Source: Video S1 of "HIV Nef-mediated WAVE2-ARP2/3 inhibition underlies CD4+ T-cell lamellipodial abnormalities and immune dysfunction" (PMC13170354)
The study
The authors film primary human CD4+ T cells, uninfected, HIV-infected or treated with inhibitors of actin regulators, and compare their shape and movement. They combine time-lapse imaging with electron microscopy and proteomics.

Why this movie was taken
It is the uninfected reference. CD4+ T cells were purified from healthy donor blood by negative selection, and activated and expanded in culture; here they are on a flat, fibronectin-coated dish with no virus. The methods give 1 s between frames, 25×, 40× or 63× objectives in an incubated chamber, and playback at 25 frames per second; whether this holds for every part of this file is not stated. Live imaging in the paper is mostly brightfield; no marker is named for this movie. The file is an edited video: it opens on black, has many repeated frames, and ends on what looks like a coloured scanning electron micrograph, a still with two blue cells and a larger red one. The paper does not explain these colours. No clock or scale bar is visible in the two frames checked.

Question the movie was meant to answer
What shape do uninfected CD4+ T cells have on this surface, and how do their shape and position change over time?

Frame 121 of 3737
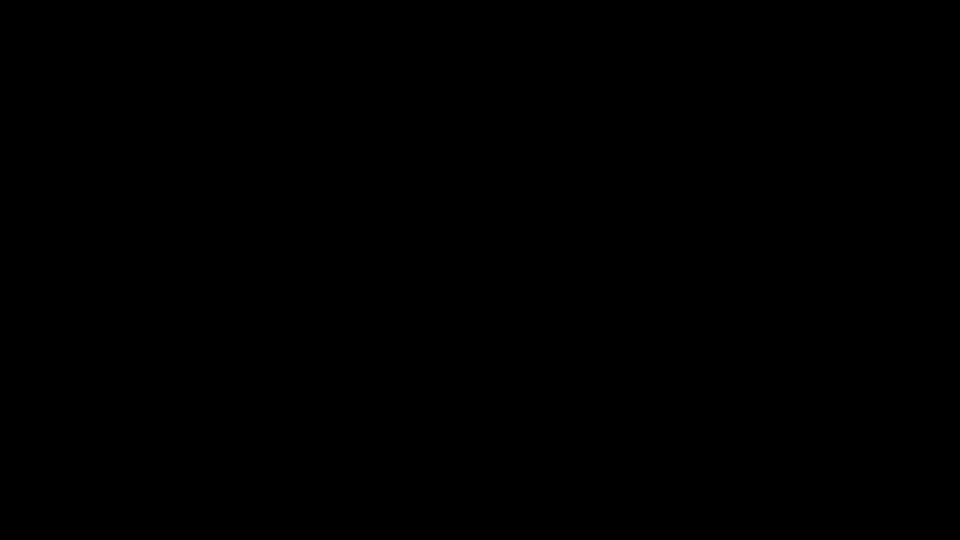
The system is the migration machinery of activated human CD4+ T cells, helper lymphocytes that patrol tissue by crawling. In T cells studied elsewhere, Rac and the WAVE complex drive Arp2/3 to build branched actin at the front, pushing out a thin lamellipodium, while RhoA and myosin II contract the rear into a uropod. Cortical actin, tethered to the membrane by ERM proteins, sets stiffness and supports microvilli. Fibronectin on the dish offers a ligand to integrins such as α4β1 and α5β1, which can couple actin flow to the surface; activation and expansion in culture generally make T cells larger and more motile than resting ones.

These cells have met no virus, so the movie should establish the baseline: whether they stay round or polarize, how quickly protrusions form and retract, and whether shape change carries the cell forward. HIV-infected or inhibitor-treated cells can then be judged against it. I would expect a mixture of rounded and polarized, crawling cells, but that is a prediction.

The cells' present state is unknown: the frame is the black opening of the edited video and shows no cell, so it says nothing about adhesion, shape or movement.

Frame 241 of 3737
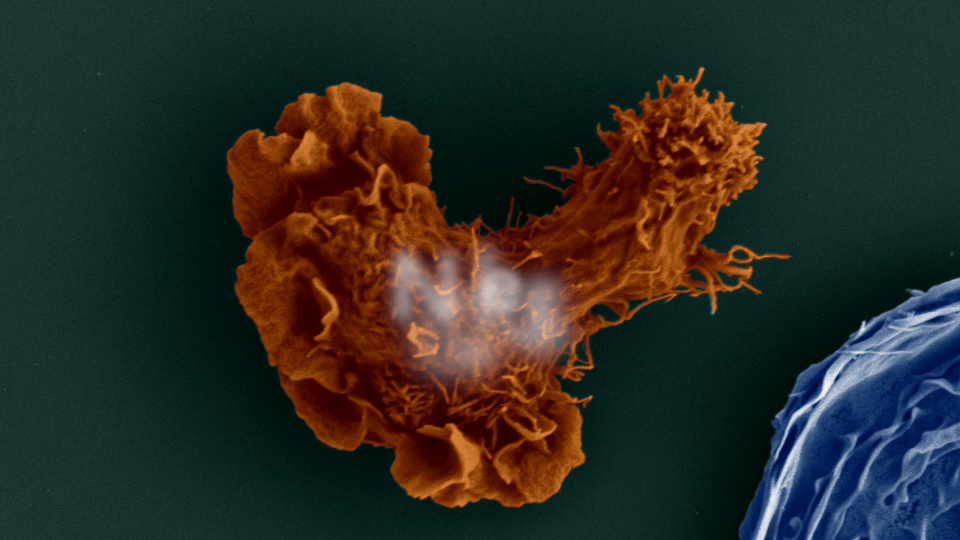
The still shows a T cell fixed in a strongly polarized state, with its surface divided into a front and a rear. The front spreads into broad, thin, overlapping sheets with upturned ruffles, captioned as the lamellipodium. These are the shapes expected where Rac, WAVE and Arp2/3 build branched actin, and ruffles probably form where a sheet lifts instead of gripping the fibronectin.

Opposite it, the cell narrows into a thick stalk whose tip is crowded with microvilli. This is probably the uropod, where other work finds ERM proteins concentrated and myosin II contracting. The thin fibres beside it could be retraction fibres or filopodia. Between the two lies the cell body, with short folds and microvilli; it probably houses the nucleus, which a surface image cannot show.

The neighbouring cell, only partly in view, carries long ridges; its identity is not given. Nothing moves, since the cell is fixed, so speed and persistence remain untested.

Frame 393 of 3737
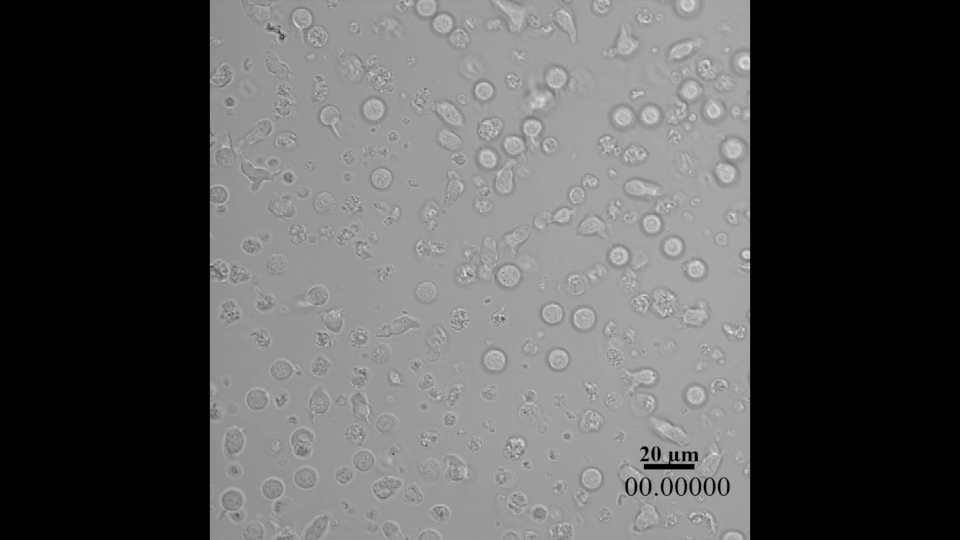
Living CD4+ T cells now appear on the fibronectin, and the population is already mixed at clock zero. Many cells are smooth spheres about 9 µm across by the scale bar; those with bright centres and dark rims are probably loosely attached, sitting higher above the dish. Scattered among them are polarized cells, some elongated to about 15 µm or more, others with a round body trailing a thin tail. In these, front protrusion and rear contraction have probably already broken the cell's symmetry, although without motion I cannot assign front and rear.

Many smaller, lumpy, granular bodies look like dying cells and fragments, common in activated T-cell cultures, so not every nonmotile object represents a resting T cell.

The captions on the fixed cell place the nucleus in the central body and name the microvilli-crowded tip the distal uropod, supporting the earlier reading. Whether the polarized cells crawl is still untested.

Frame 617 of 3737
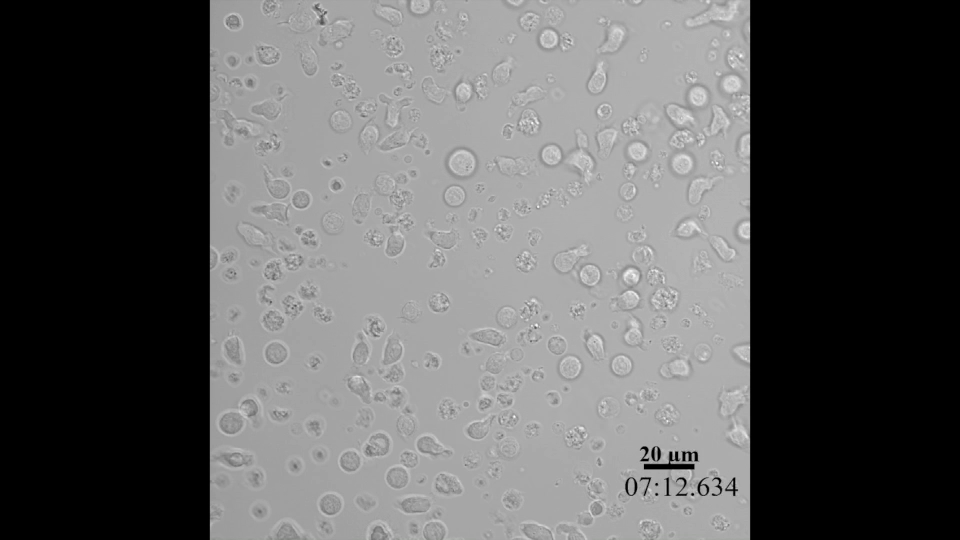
The polarized CD4+ T cells are crawling and remodelling over the seven minutes on the clock, and a few cells change class, while most spheres hold their shape and are carried along. Round cells and a dark debris particle drift the same way, one sphere by about 18 µm in under four minutes, whereas a large granular body stays put. That shared direction suggests medium flow or settling moving weakly attached cells, which supports the earlier reading of the spheres.

Elongated cells behave differently: they turn, shorten, bulge and re-extend within 60–80 s, and one appears to move about 8 µm against the drift. Such movement needs internal force, probably actin-driven protrusion at the front with myosin II retracting the rear, and integrins giving grip on fibronectin.

Shape also converts in both directions. One drifting sphere grows a tail and is elongated about 70 s later, while a large elongated cell beside it broadens and becomes a smooth sphere over about three minutes. Rounded and polarized cells therefore exchange members. Drift out of the field still probably explains part of the fall in bright spheres.

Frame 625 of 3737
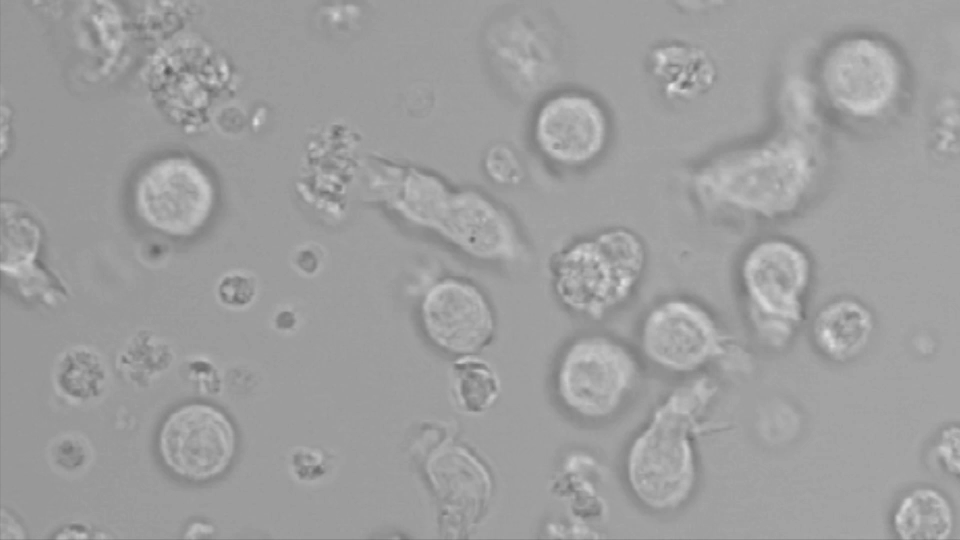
The movie now returns to near clock zero and shows part of the same field enlarged, so these CD4+ T cells are ones already met and no change of state has happened between the two views. The enlargement shows how each polarized cell divides its surface. A smooth, rounded body, probably holding the nucleus, gives way at one end to thin, folded membrane: one pear-shaped cell has a ruffled process with fine spikes, and another has a layered, skirt-like sheet.

The sheets suggest Arp2/3-branched actin. The spikes could be filopodia or retraction fibres, so which end leads remains open. An elongated cell has a waist, perhaps a cortical contraction, though two overlapping cells could look similar.

Smooth spheres lie close by in the same medium, so polarity probably depends on each cell's own state or adhesion. One nearly round cell bears a small tuft, suggesting that shape is graded and not simply round or polarized.

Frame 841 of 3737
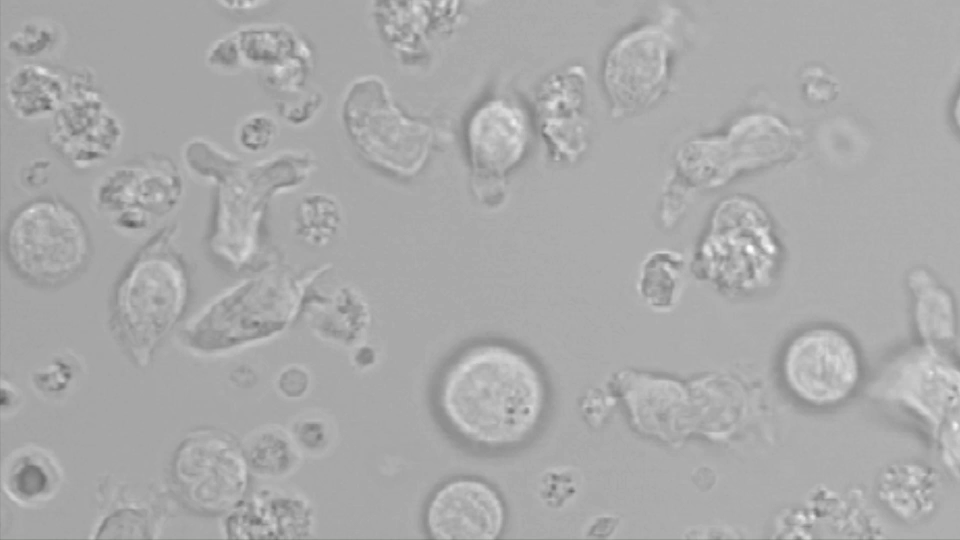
The CD4+ T cells keep breaking and rebuilding their polarity, and the enlarged view of the same seven minutes lets single cells be followed in both directions. One large, elongated, ruffled cell becomes a broad polygon and then, over about three minutes, a smooth sphere about 10.6 µm across. A neighbouring smooth sphere takes the opposite course: it grows a tail, folds its membrane and is elongated about 70 s later. Loss of front protrusion or grip, with cortical tension taking over, could produce the rounding; entry into mitosis is another possibility for so large a cell. Another cell goes from round to triangular, back to round, and then elongates.

A large cell gives the clearest evidence for direction. It moves about 19 µm in 95 s, or some 12 µm per minute, across the shared drift, its broad, ruffled end leading and a narrow, knobbed process trailing. This fits an actin-driven front and a myosin-contracted uropod. Another cell carries two lobes at one end, perhaps competing fronts.

A neighbouring sphere stays smooth while drifting with debris, and a granular body is carried about 14 µm, so drift persists throughout.

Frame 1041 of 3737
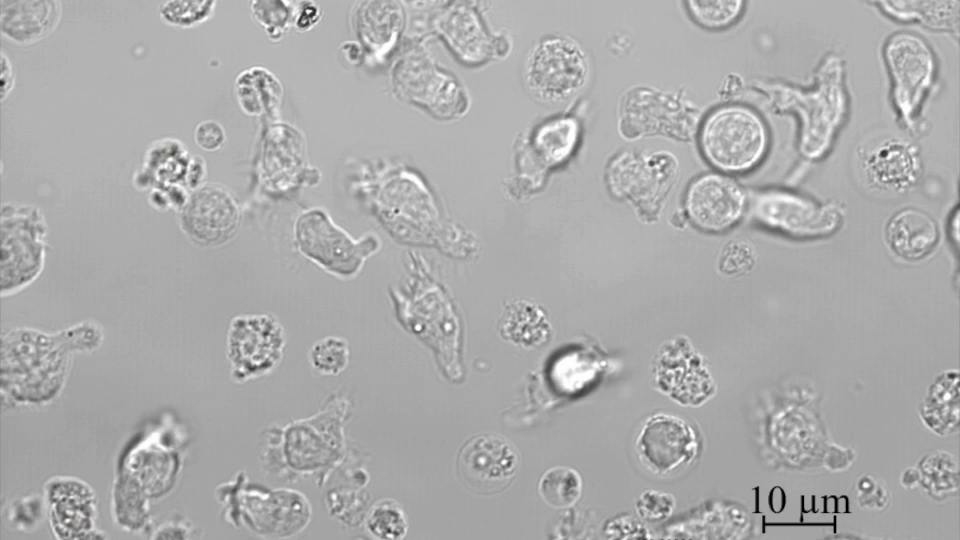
Polarity in these CD4+ T cells extends from the membrane to the organelles, as a sectioned cell now shows. Mitochondria and dense, probably lysosomal, bodies fill the elongated arm bearing most microvilli, which fits a uropod; in other T cells mitochondria gather there [PMC3428288]. The nucleus, deeply indented on that side, separates it from nearly organelle-free cytoplasm opposite, where an actin meshwork probably excludes organelles behind the front. This supports placing the nucleus in the body.

In a separate live clip, two cells with broad, thin, ruffled fronts advance front-first, and one leaves the view. The other moves its nuclear region about 23 µm while its front splits and re-forms and its narrow rear trails a small tuft. A smooth sphere travels about 19 µm in nearly the same direction, however, and free debris drifts that way too, while a granular body stays fixed. Drift could therefore explain much of the displacement; the remodelling front shows active protrusion, not proven propulsion.

The latest cut shows another mixed field of spheres, knob-tailed cells and branched cells, so the coexistence recurs, but no cell can be tracked into it.

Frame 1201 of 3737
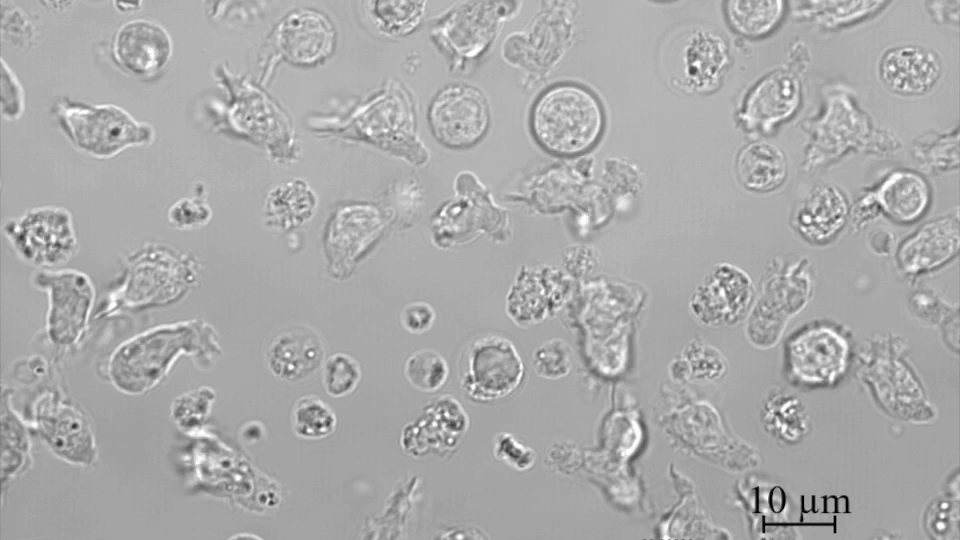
The polarized CD4+ T cells keep reorganizing their fronts, while the two large, smooth spheres hold their shape throughout. One cell, probably the same throughout because of its distinctive vesicles, goes from compact to three-lobed, elongates, broadens and becomes lobed again. Such cycling could reflect competing Arp2/3-driven protrusions that form and collapse as cortical contraction shifts.

Spheres and granular bodies all drift in a similar direction, by about 23–37 µm, so granular bodies are not reliably fixed here and make poor anchors. Unequal drift separates two initially touching spheres, which whole-field movement alone cannot do; flow acting on cells with different attachment or height could.

The vesicle-marked cell is carried along too, but also moves sideways against the drift, from beside the smaller sphere to about 13 µm from it on another side. That supports active crawling better than raw displacement does. A bright, compact cell also seems to lengthen into a ruffled one, perhaps gaining contact with the fibronectin, though crossings make its later path uncertain.

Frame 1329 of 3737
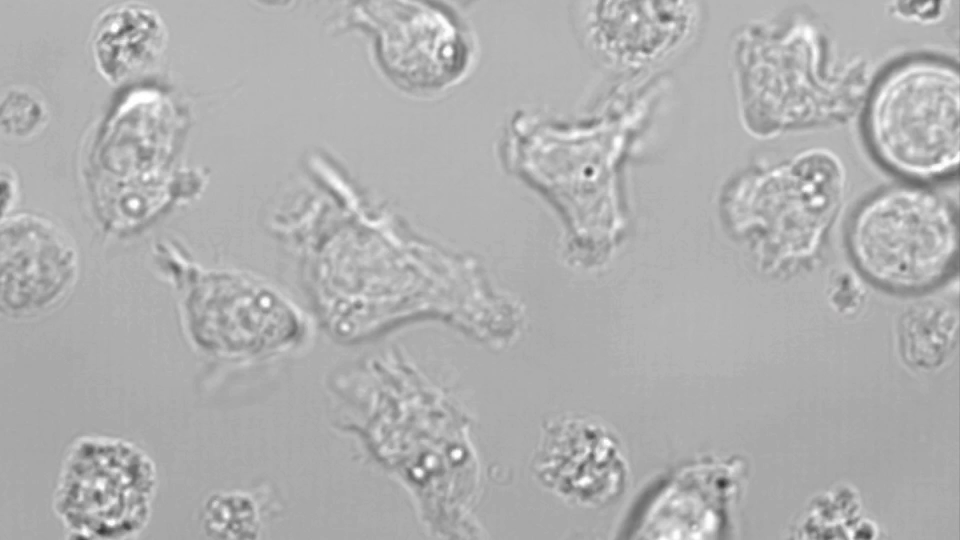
Polarity in these CD4+ T cells reaches the nucleus as well as the cytoplasm. In the sectioned cell the nucleus is bent and deeply cleft, and its second, smaller profile is probably a lobe joined outside the section. The cleft opens toward a long arm in which mitochondria lie along the axis among a few dense, probably lysosomal, bodies. This repeats the organelle-filled arm seen earlier and suggests transport along microtubules, perhaps from a centrosome near the cleft; actomyosin squeezing could also fold the nucleus. Two neighbouring cells have smoother, oval nuclear profiles, so nuclear shape may follow cell shape, though section plane could also explain it. The view pans over fixed material, so nothing here moves.

The living view that follows is the previous field enlarged and returned to its start, so it adds detail and not new cells. Several cells spread broad, ruffled sheets, one has three corners, perhaps competing protrusions, and others taper to narrow, knobbed processes. Two touching spheres, the pair already followed, remain smooth beside them.

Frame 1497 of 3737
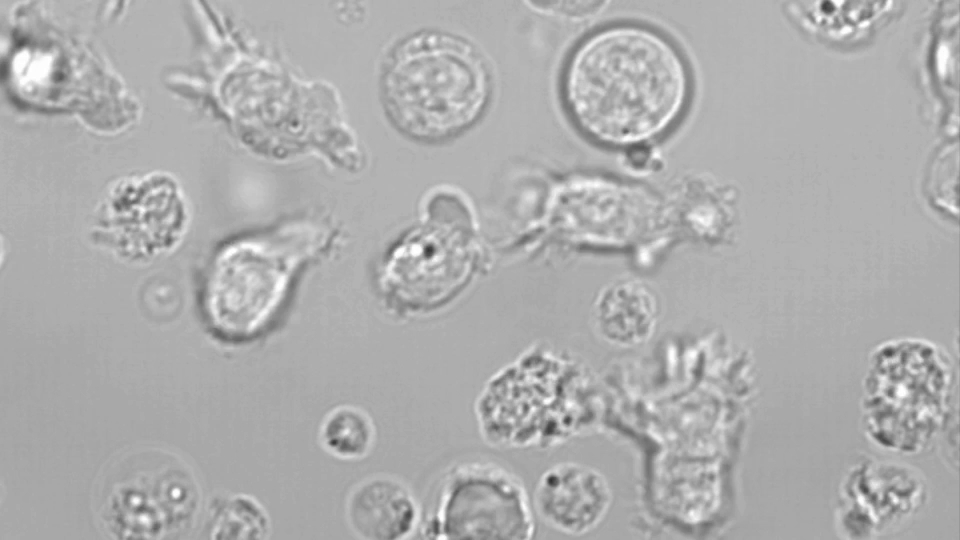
These CD4+ T cells are cycling between competing protrusions and compact shapes. The paired spheres and vesicle-marked cell go through the same sequence as before because this is the earlier clip enlarged, so it is not an independent repeat.

It does show more of another cell, probably the same one throughout. It elongates, then narrows into a neck between its body and a rounded bulb; later the body stretches again, with spikes at one end and a small ruffled knob at the other. The bulb goes out of focus, as a uropod lifted off the fibronectin would, with myosin II perhaps tightening the neck; an overlapping second cell is possible. The cell also changes sides relative to the large sphere, which shared drift cannot explain, so crawling is likely.

The large sphere stays smooth, whereas its smaller neighbour loses its dark rim and gains fine edge bumps. It may be settling or beginning to ruffle, though a focus change could look similar.

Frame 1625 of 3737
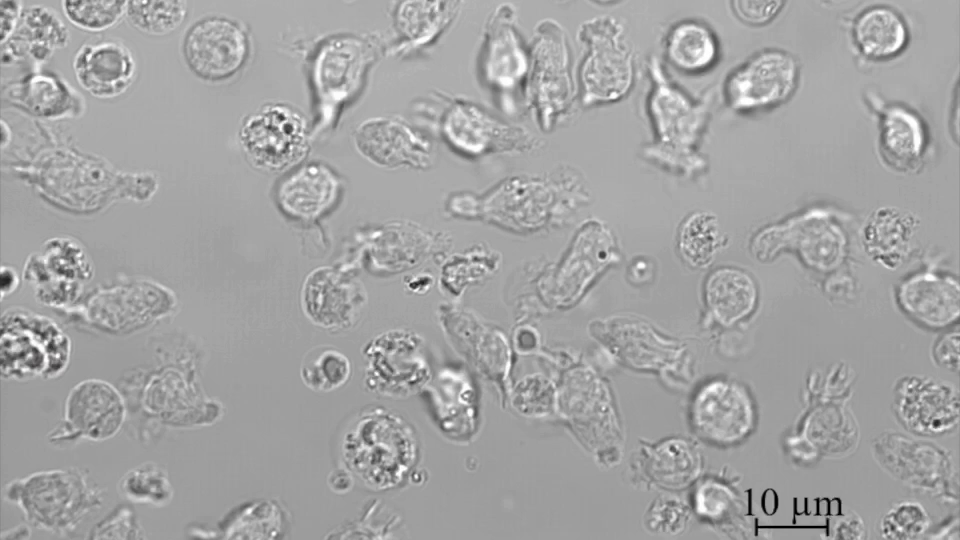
Polarity in these CD4+ T cells appears to be set cell by cell. In the new wide field, one cell has a ruffled, broad end and a knob at the other, about 20 µm apart, while another cell points its knob the opposite way and a third tapers to a tail at yet another angle. Shared flow shaping the cells should align these axes, so internal symmetry breaking by actin and myosin is likelier, though a static view cannot show which end leads. Polarized cells outnumber smooth spheres here. One nearly round cell trails two thin fibres, probably retraction fibres or filopodia, supporting graded shape.

A sectioned cell again has a deeply cleft nucleus facing its arm, with mitochondria beside the cleft and at the arm's base. Here, though, the farther arm holds few large organelles, and fine projections also surround the nuclear end. Organelles thus may not fill the whole arm, and microvilli alone do not identify a uropod.

Nothing moved in the fixed section, and no cell can be tracked across the cuts.

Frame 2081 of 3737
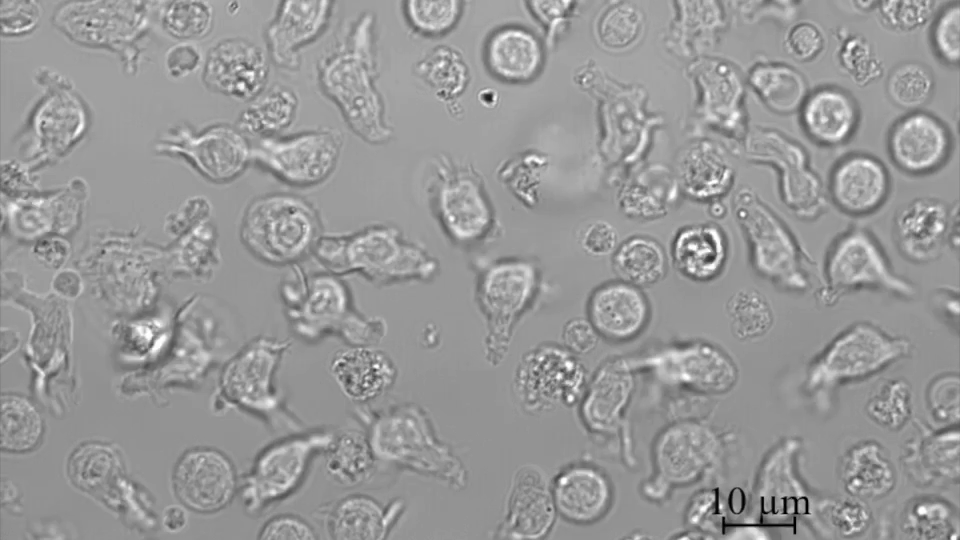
Rounded CD4+ T cells in this new field are polarizing, because elongated cells become more common and smooth spheres fall from roughly nineteen to about twelve, and one conversion can be followed. Three smooth spheres sit beside a large granular body. One grows a thin tail, elongates abruptly and spreads a ruffled, fan-like membrane at the opposite end, then stays polarized and bends past its neighbours. Such conversion would fit a cell gripping fibronectin, with actin protrusion and myosin II contraction overcoming uniform cortical tension. The other two spheres remain smooth in the same place, so the response is set cell by cell and is not synchronous.

The granular body itself drifts about 13 µm and one of the unchanged spheres about 7 µm, so spheres leaving the field probably account for part of the fall in number. Elsewhere two round cells joined by a bright stalk give way to two elongated cells with thin processes, although those identities are less certain.

In the preceding field, shown at two magnifications, cells also stretch, bend and grow lobes, while debris drifts by unequal amounts. The fixed section is another cell with a cleft nucleus facing a mitochondria-filled arm. With no visible clock, polarization speed stays unknown.

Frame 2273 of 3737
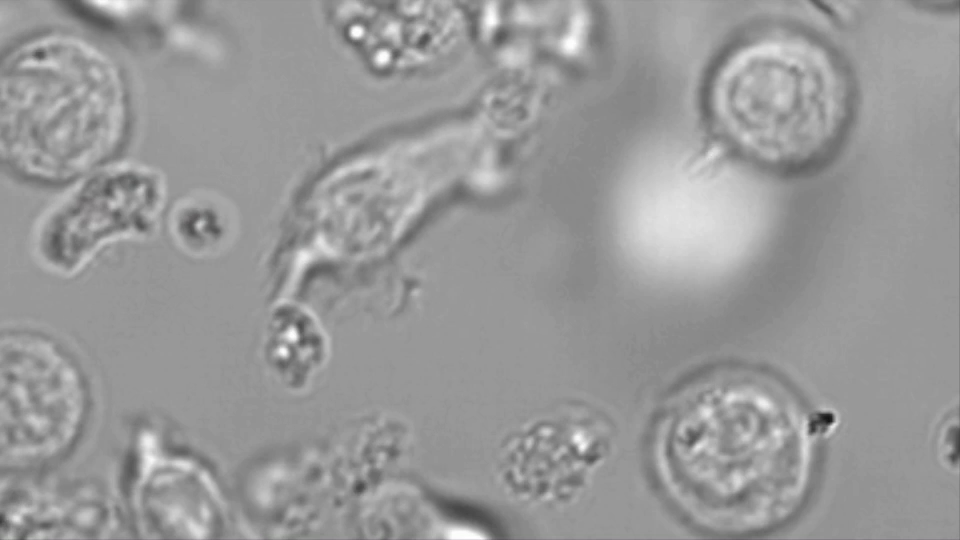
CD4+ T cells here remodel more than they travel, and a fixed pair now shows competing fronts at membrane level. In the wide field, a fringed cell with a narrow tail is probably the one that later has three arms, though identity is inferred. A granular body beside it shifts about 2-3 µm and a dark-cored round cell about 7 µm, so drift is slow but unequal. Two neighbouring spheres stay smooth, so conversion remains incomplete.

Of the fixed cells, one opens into a single fan of ruffled sheets opposite a tapering, microvillus-covered stalk. The other has separate sheets on two arms plus a third, narrow villous arm. That supports my earlier guess that lobed cells hold rival lamellipodia, probably Arp2/3-driven, with the narrow arm perhaps the uropod. Microvilli also coat both bodies, so again they do not mark the uropod alone.

The live close-up then returns to the start of the same wide field. It shows an elongated cell with thin membrane along one flank and a stalk ending at a granular body, either its uropod tip or an attached fragment. A nearby sphere bears two short spikes.

